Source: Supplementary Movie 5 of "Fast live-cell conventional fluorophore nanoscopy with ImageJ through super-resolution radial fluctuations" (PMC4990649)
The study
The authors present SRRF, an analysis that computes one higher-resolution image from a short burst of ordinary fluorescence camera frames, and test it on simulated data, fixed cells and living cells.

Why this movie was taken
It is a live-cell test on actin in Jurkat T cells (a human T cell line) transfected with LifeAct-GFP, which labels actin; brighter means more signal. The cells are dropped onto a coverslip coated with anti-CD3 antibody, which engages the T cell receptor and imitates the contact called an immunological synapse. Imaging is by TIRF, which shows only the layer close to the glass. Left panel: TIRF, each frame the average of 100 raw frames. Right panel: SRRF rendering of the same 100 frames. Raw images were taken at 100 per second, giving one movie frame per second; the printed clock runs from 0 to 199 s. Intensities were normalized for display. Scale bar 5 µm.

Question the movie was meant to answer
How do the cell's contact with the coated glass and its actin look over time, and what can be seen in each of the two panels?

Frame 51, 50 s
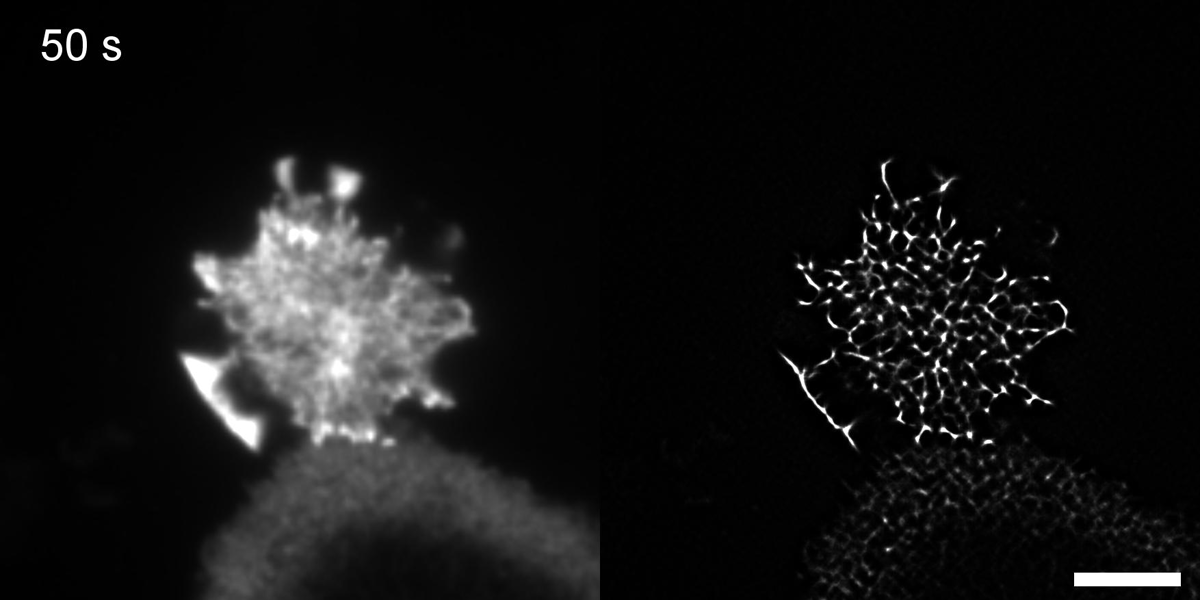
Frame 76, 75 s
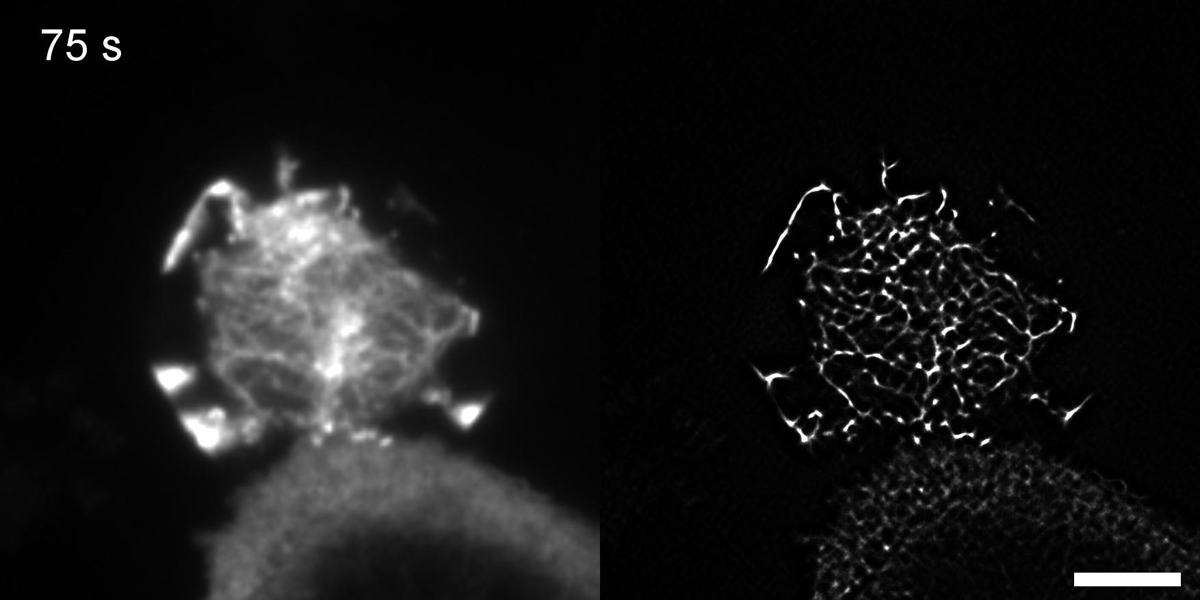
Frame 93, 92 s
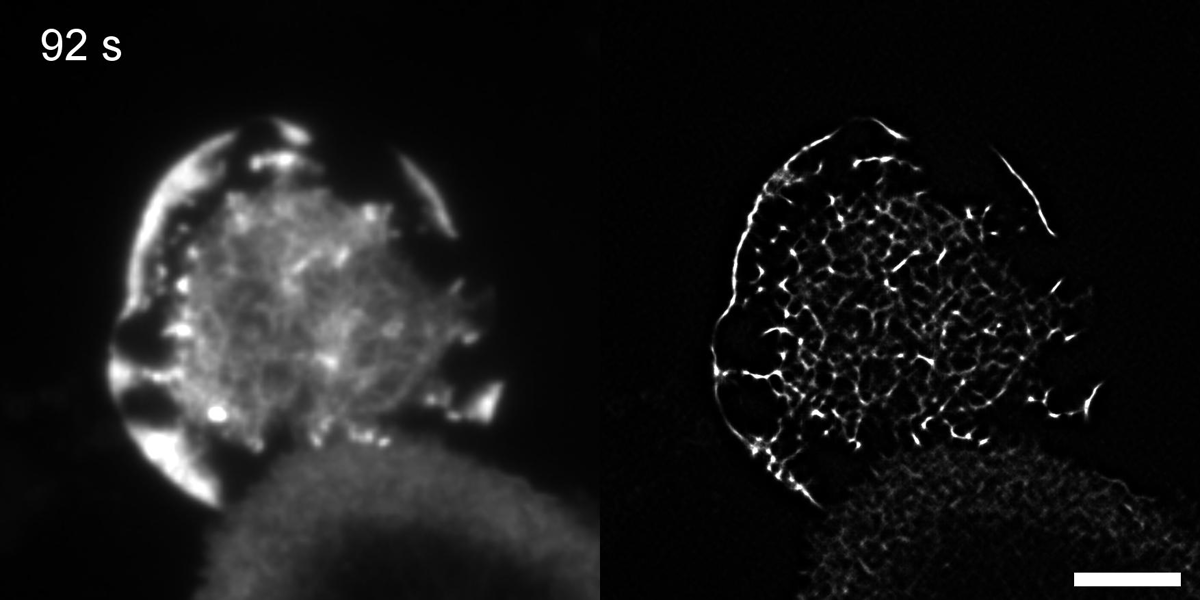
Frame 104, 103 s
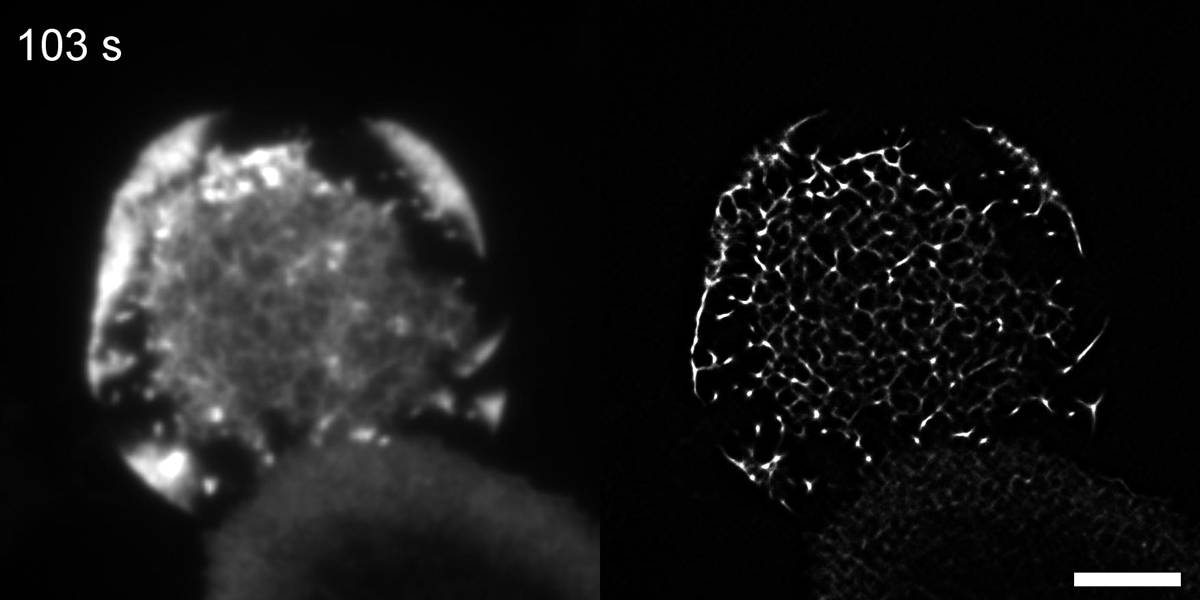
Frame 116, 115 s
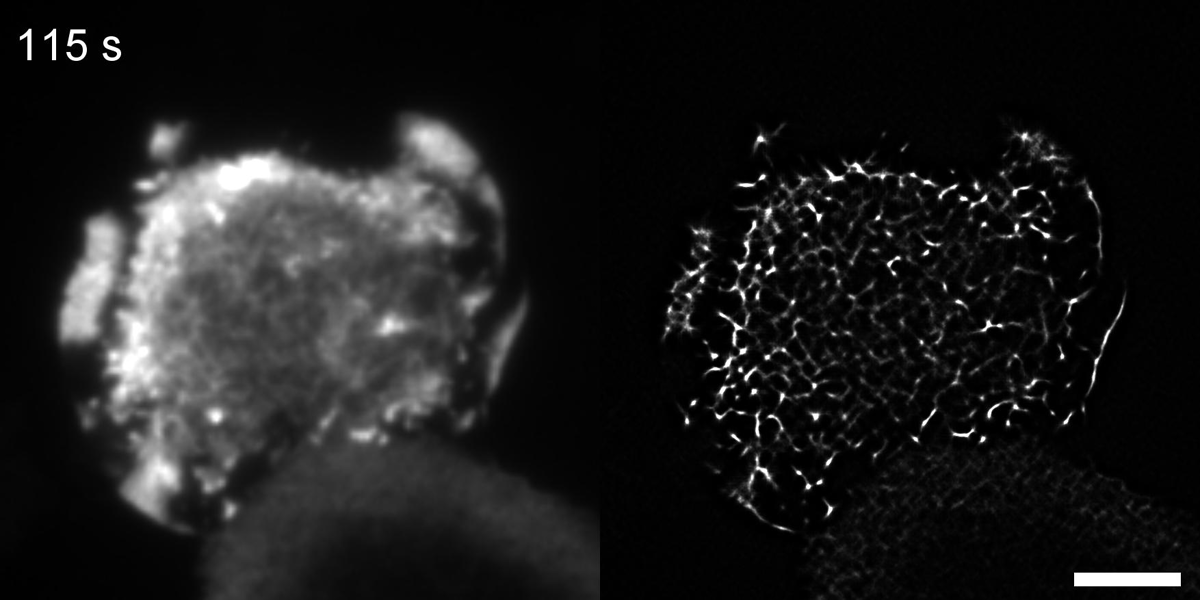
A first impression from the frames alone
The rim extends sideways several times faster than it advances outward. Seen: between 79 and 85 s a thin arc grows along the margin from the lower patch by roughly 3 µm, about 0.5 µm/s by eye, and nearly meets the hooked rim. Outward advance is near 0.1 µm/s. The new arc borders a rounded dark pocket. Inference: this may be a lateral activation wave of actin assembly, or a pre-existing overhanging edge zipping down onto the glass. The notes describe the arcs joining but not the difference between lateral and outward speeds.

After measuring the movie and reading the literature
A gap in the cell's rim fills in place
As one T cell spreads on coated glass, a missing stretch of its bright rim fills within a few seconds, but it lights up first at a separate spot along an edge that was already dimly visible, so the fast sideways speed is not the speed of one travelling front and may simply be an overhanging edge settling onto the glass.

As this T cell spreads, its actin-rich margin meets the glass as bright patches with dark gaps. The reader picked one gap on the left, between a hooked rim and a lower patch, where a thin arc completes the margin. The arc is real in TIRF and SRRF: about 3 to 3.5 µm fills in roughly 6 s, near 0.5 µm/s, while outward advance is 0.1 to 0.2 µm/s.

The frame-by-frame data do not show one front. The lower tip crept at about 0.25 µm/s until frame 82; then a second streak appeared further up while the stretch between stayed dark (SRRF frame 82: 91 at row 316, 8 at row 332, 104 at the tip). TIRF gives the same order at every threshold. The fast average joins two sites, so it is not a propagation speed.

Height above the glass was not measured, and cannot be from this movie; that is the test the explanation needs. What is seen is that the pocket was not empty: a dim plateau, above a model of glow from bright rims, brightened for twenty seconds, and the arc formed at its border. In a count over the whole movie, 12 of 13 landings ended at or inside the earlier haze border and 11 of 13 were preceded by rising dim signal. Against this, the hook's lower flank landed 0.67 µm beyond earlier haze with almost no rise; 6 of 13 had a single landing site; and most wide haze did not land in the next 11 s. Part of the haze association is built in, because only recessed sites can jump, and nearby rims add glow.

An existing overhanging edge settling at more than one place is thus the best reading of this gap (about 65%). Separate fronts of actin assembly, or assembly in place, remain possible because TIRF mixes height with actin amount. Lateral and outward speeds are mostly similar elsewhere, so no general rule follows.

In other movies the same automated rule finds one event in Movie 6 and none in Movies 7 and 8. The arc I noticed in Movie 7 partly re-occupies earlier ground and is not counted.

The paper does not report edge speeds or this closure. Lateral propagation of edge activity in spreading fibroblasts is known (PMC2581916). What remains is a modest single-cell case and a caution about reading edge speeds from TIRF.

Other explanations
1. Lateral activation wave of actin assembly along the margin: about 15% for this gap. For: steady lateral creeping elsewhere (hook flank 0.23 µm/s, right rim 0.11-0.18 µm/s), 6 of 13 events with one site, and the hook flank advancing beyond earlier haze. Against, here: non-monotonic arrival with a separate island. Two fronts started at separate sites would still fit. 2. In-place actin polymerisation in an edge already near the glass, without descent: about 15%. For: about tenfold brightening; TIRF cannot separate assembly from approach. Against: gradual haze rise across the whole pocket beforehand, which is also only indirect. 3. Glow, display scaling or SRRF artefact: under 5%. Raw TIRF shows the arc, scaling changes little, glow underpredicts the pocket. 4. A general lateral-versus-outward difference along the rim: not supported; ratios 0.8 to 1.6 on most tracked flanks, 3.4 on one (hook lower flank, levels 40 and 60); values at level 90 (0.3 to 1.4) included tracking failures.

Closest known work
Nearest, opened in passages: PMC2581916, TIRF edge-velocity maps of spreading fibroblasts with lateral propagation of edge activity at 0.38 µm/s and about 1.5 µm/s (periodic contractions). Same: edge activity moving along the rim faster than it moves outward, seen as contact forms in TIRF. Differs: fibroblasts, membrane edge, repeated travelling contractions. Left as new: one gap in one Jurkat cell filling from two sites at the border of pre-existing dim signal. PMC6898998 (passages opened): TIRF-SIM of Jurkat and primary T-cell actin, edge curvature and flow; no gap closure in the passages returned. Not opened, abstract only: PMC5762918 (fast cortical waves in immune cells linked to membrane shape), PMC3305346 (curvature waves in Dictyostelium, about 35 µm/min). Recalled but not found: Döbereiner and co-workers on lateral membrane waves; Upadhyaya laboratory on Jurkat spreading. These could already cover it.

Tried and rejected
A single lateral front in this gap (non-monotonic arrival at five thresholds and in SRRF). A general lateral-to-outward ratio (most flanks near 1). Glow as the whole cause of the pocket haze. Frame repetition or scaling. Movie 7 arc as an independent repeat (fails the automated rule). The earlier pixel-level haze comparison (747 against 22,807 non-independent points) is replaced as main evidence by 13 events.

